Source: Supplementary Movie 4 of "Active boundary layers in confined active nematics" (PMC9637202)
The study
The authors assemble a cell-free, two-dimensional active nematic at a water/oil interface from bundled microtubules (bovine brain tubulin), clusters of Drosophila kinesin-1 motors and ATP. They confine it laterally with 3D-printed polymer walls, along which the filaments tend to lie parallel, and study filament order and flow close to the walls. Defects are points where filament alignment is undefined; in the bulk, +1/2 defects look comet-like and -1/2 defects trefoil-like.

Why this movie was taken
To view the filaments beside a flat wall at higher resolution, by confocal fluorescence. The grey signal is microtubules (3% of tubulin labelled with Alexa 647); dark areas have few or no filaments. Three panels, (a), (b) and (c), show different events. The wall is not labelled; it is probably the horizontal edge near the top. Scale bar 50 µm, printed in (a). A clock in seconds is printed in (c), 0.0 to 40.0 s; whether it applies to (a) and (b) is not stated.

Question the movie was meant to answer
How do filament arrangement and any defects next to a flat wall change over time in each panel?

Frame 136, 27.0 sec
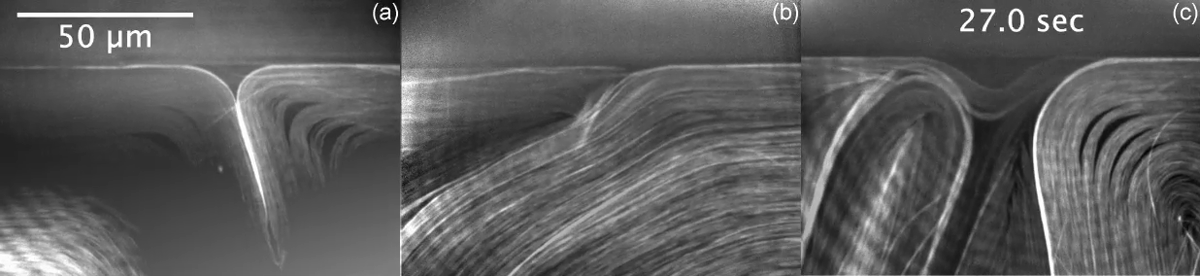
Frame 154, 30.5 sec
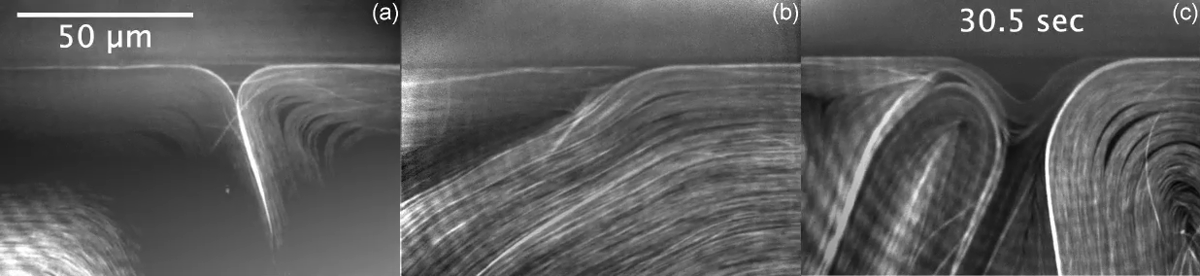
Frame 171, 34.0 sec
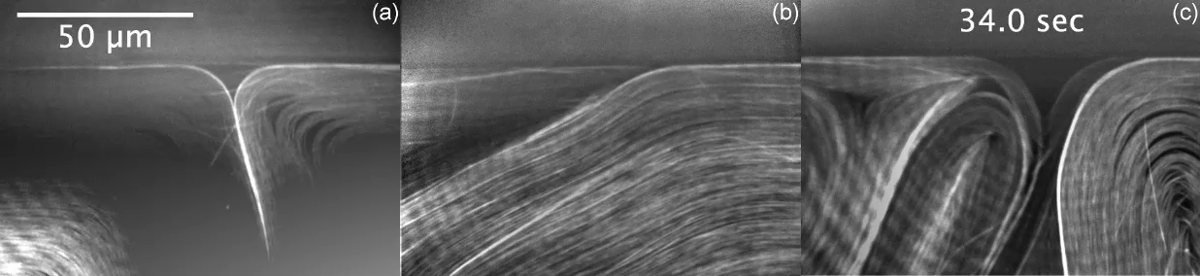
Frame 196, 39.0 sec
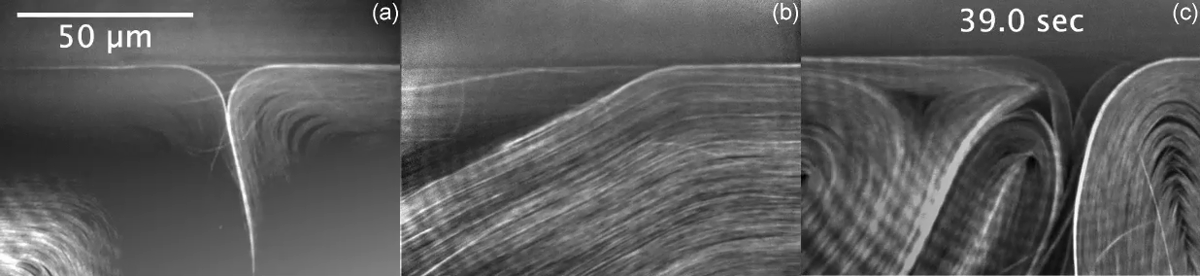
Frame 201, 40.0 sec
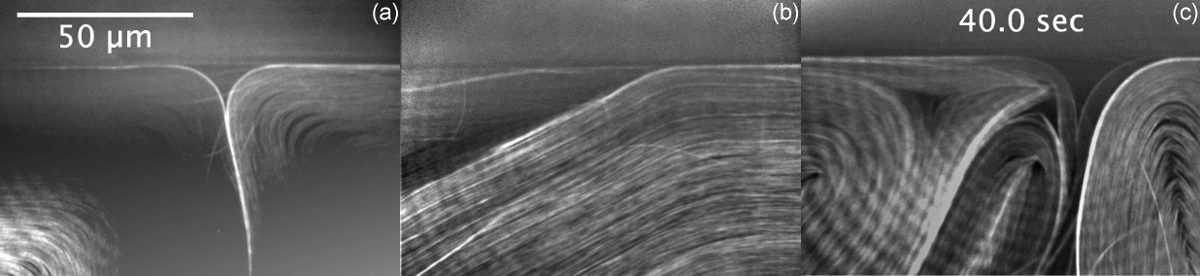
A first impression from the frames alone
The fold over the travelling +1/2 may be an unreported new defect pair. Seen: bundles run along the wall, turn back sharply at a pointed fold and join the traveller's trailing flank. A dark gap widens below the fold, bounded by the fold, the traveller's arches and the torn wall-layer bundles. The fold tip keeps pace with or slightly outruns the core while the core veers inward. Inference: the fold is a hairpin, so it is +1/2-like, and the three-sided gap beneath it would be its -1/2 partner. The pair would form by peeling of a +1/2 defect's outer cap, not by buckling of a flat layer. Earlier notes described only a fold and a gap.

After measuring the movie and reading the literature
Sharp filament fold reads as ordinary defect pair
In one recorded event beside a wall, a sharp fold over a moving comet-like defect opens a dark gap and, in about the last two seconds, reads as a tightly bound pair of opposite defects, much like pairs the authors' own charge movie marks at other sharp filament folds.

In panel (c) a comet-like +1/2 defect moves right along the wall while two wall defects merge ahead of it. The first reader noticed a pointed fold above it, with a dark gap beneath, and proposed a new defect pair. This is one event, and the movie ends before separation can be judged; filament continuity at the tip cannot be tested without z-stacks.

Fold and gap are real and start earlier than stated: a slit is visible at the left edge by about 18 s. The gap widens from under 1 µm² at 28 s to about 40 µm² at 36.6 s. The tip speeds up from 2.5 to 3.5 µm/s while the core slows to 2.0 µm/s along the wall and veers inwards, so the tip overtakes it (tip hand-picked).

I computed filament direction and winding in every distinct image from 23.6 s. Up to 35.6 s a pair is found in at most 1 of 24 detector settings. It rises above background (6-19 % in random boxes) from 37.6 s, 10 of 24, to 24 of 24 at 40 s: six distinct images. Fold and gap together sum to zero in 34 of 34 images at R≥2.5. Apparent distance rises at coarse smoothing, to 4-5 µm, but not clearly at finer smoothing. The known core reads correctly in 34 of 34 images at R≥6, though in only 24 of 34 at R=4; intact crimps give no pair at R≥4 but do in 2 of 4 frames at R=2.5.

So the reader's charges hold for about the last two seconds, and the gap came first. The likely reason is geometric: the corner turns by about 90° or more at some probe points from 38 s, and synthetic unbroken layers give no pair up to 90° and one from 110°. The match is rough, since detections began slightly earlier. Winding therefore cannot show a hairpin, and the -1/2 sits where there are no filaments. Brightness over the tip relative to the flank falls from 0.88 to 0.48, hinting at breakage, but recovers to 0.68. Compression by the right arch is inference.

Supplementary Fig. 4 shows this event without marking the fold; its legend and the reviewer reply report broken filaments. The text explains crimps as voids from high curvature, and the authors' charge movie marks adjacent + and - spots at a sharp fold in 3 of 15 frames viewed. A review states that ±1/2 pairs form as bundles bend. The fold is an undescribed instance of a known process; what is left as new is the order, void then charge, seen once. Recording beyond 40 s with z-stacks would decide whether the pair unbinds or heals.

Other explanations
1. True hairpin with free, separating defects, as the reader proposed (about 15 %). For: V-shaped bright limbs; separation rising at R=6 and 8. Against: separation does not rise clearly at R=4 and falls at the end at R=2.5; it stays within the void; only 6 distinct images; the tip/flank brightness ratio recovers from 0.48 to 0.68 instead of falling.
2. Filaments break, leaving a tear and no lasting defects (about 15 %, may coexist with the best explanation). For: Supplementary Fig. 4 legend and the reviewer reply say filaments break in this event; the ratio falls from 0.88 to 0.48. Against: the breakage drawn concerns filaments of the +1/2 between the wall defects, not this fold; the ratio recovers at the end.
3. Void-edge gradient artefact (about 5 %). Against: the pair persists across log, linear and normalised images, and in 2-3 of 3 smoothings with the void masked from 37 s. For: masking still loses it in 1 of 3 at 39.6 and 40.0 s, random boxes give 6-19 %, and crimps give pairs in 2 of 4 frames at R=2.5.
4. The trailing trefoil is the fold's partner. Unlikely: fold plus gap already sum to zero in 34 of 34 images at R≥2.5.
5. Two overlapping sheets in z: not testable from one plane.

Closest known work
Nearest opened: PMC9637202 (source). Same: the event, voids from high curvature, broken filaments, +/- charge spots at crimps and folds. Left as new: winding of this fold over time and the order void first, charge later, in 1 event.
PMC6104062, review "Active nematics" (opened by keyword). Same: ±1/2 pairs form as a bundle bends and then separate; walls of high distortion are preferred sites. Differs: the passages read do not describe peeling of the cap of an existing +1/2.
PMC3499644: attempted, not in the open collection, so untested.
Other hits were read only as titles and openings; none described this. The search covers only openly licensed papers, so a missed report is quite possible.

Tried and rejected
Void edge as sole source of the pair: three normalisations and a masked void; the pair mostly persists, but masking loses it in 1 of 3 smoothings in the last two images. First synthetic control let the kink line leave the image and gave two -1/2 and no +1/2 from 100°; replaced by rounded layers. R=1.5 px gives noise pairs and fails the controls; discarded. Gap area after 37 s discarded, regions merge. Detections at 36.0-37.0 s no longer counted: within background. A pair already at frame 154: rejected, 0 of 24 settings at 30-31 s. Winding before 23.6 s was not measured. Repeats counted by eye only; no automated fold count.

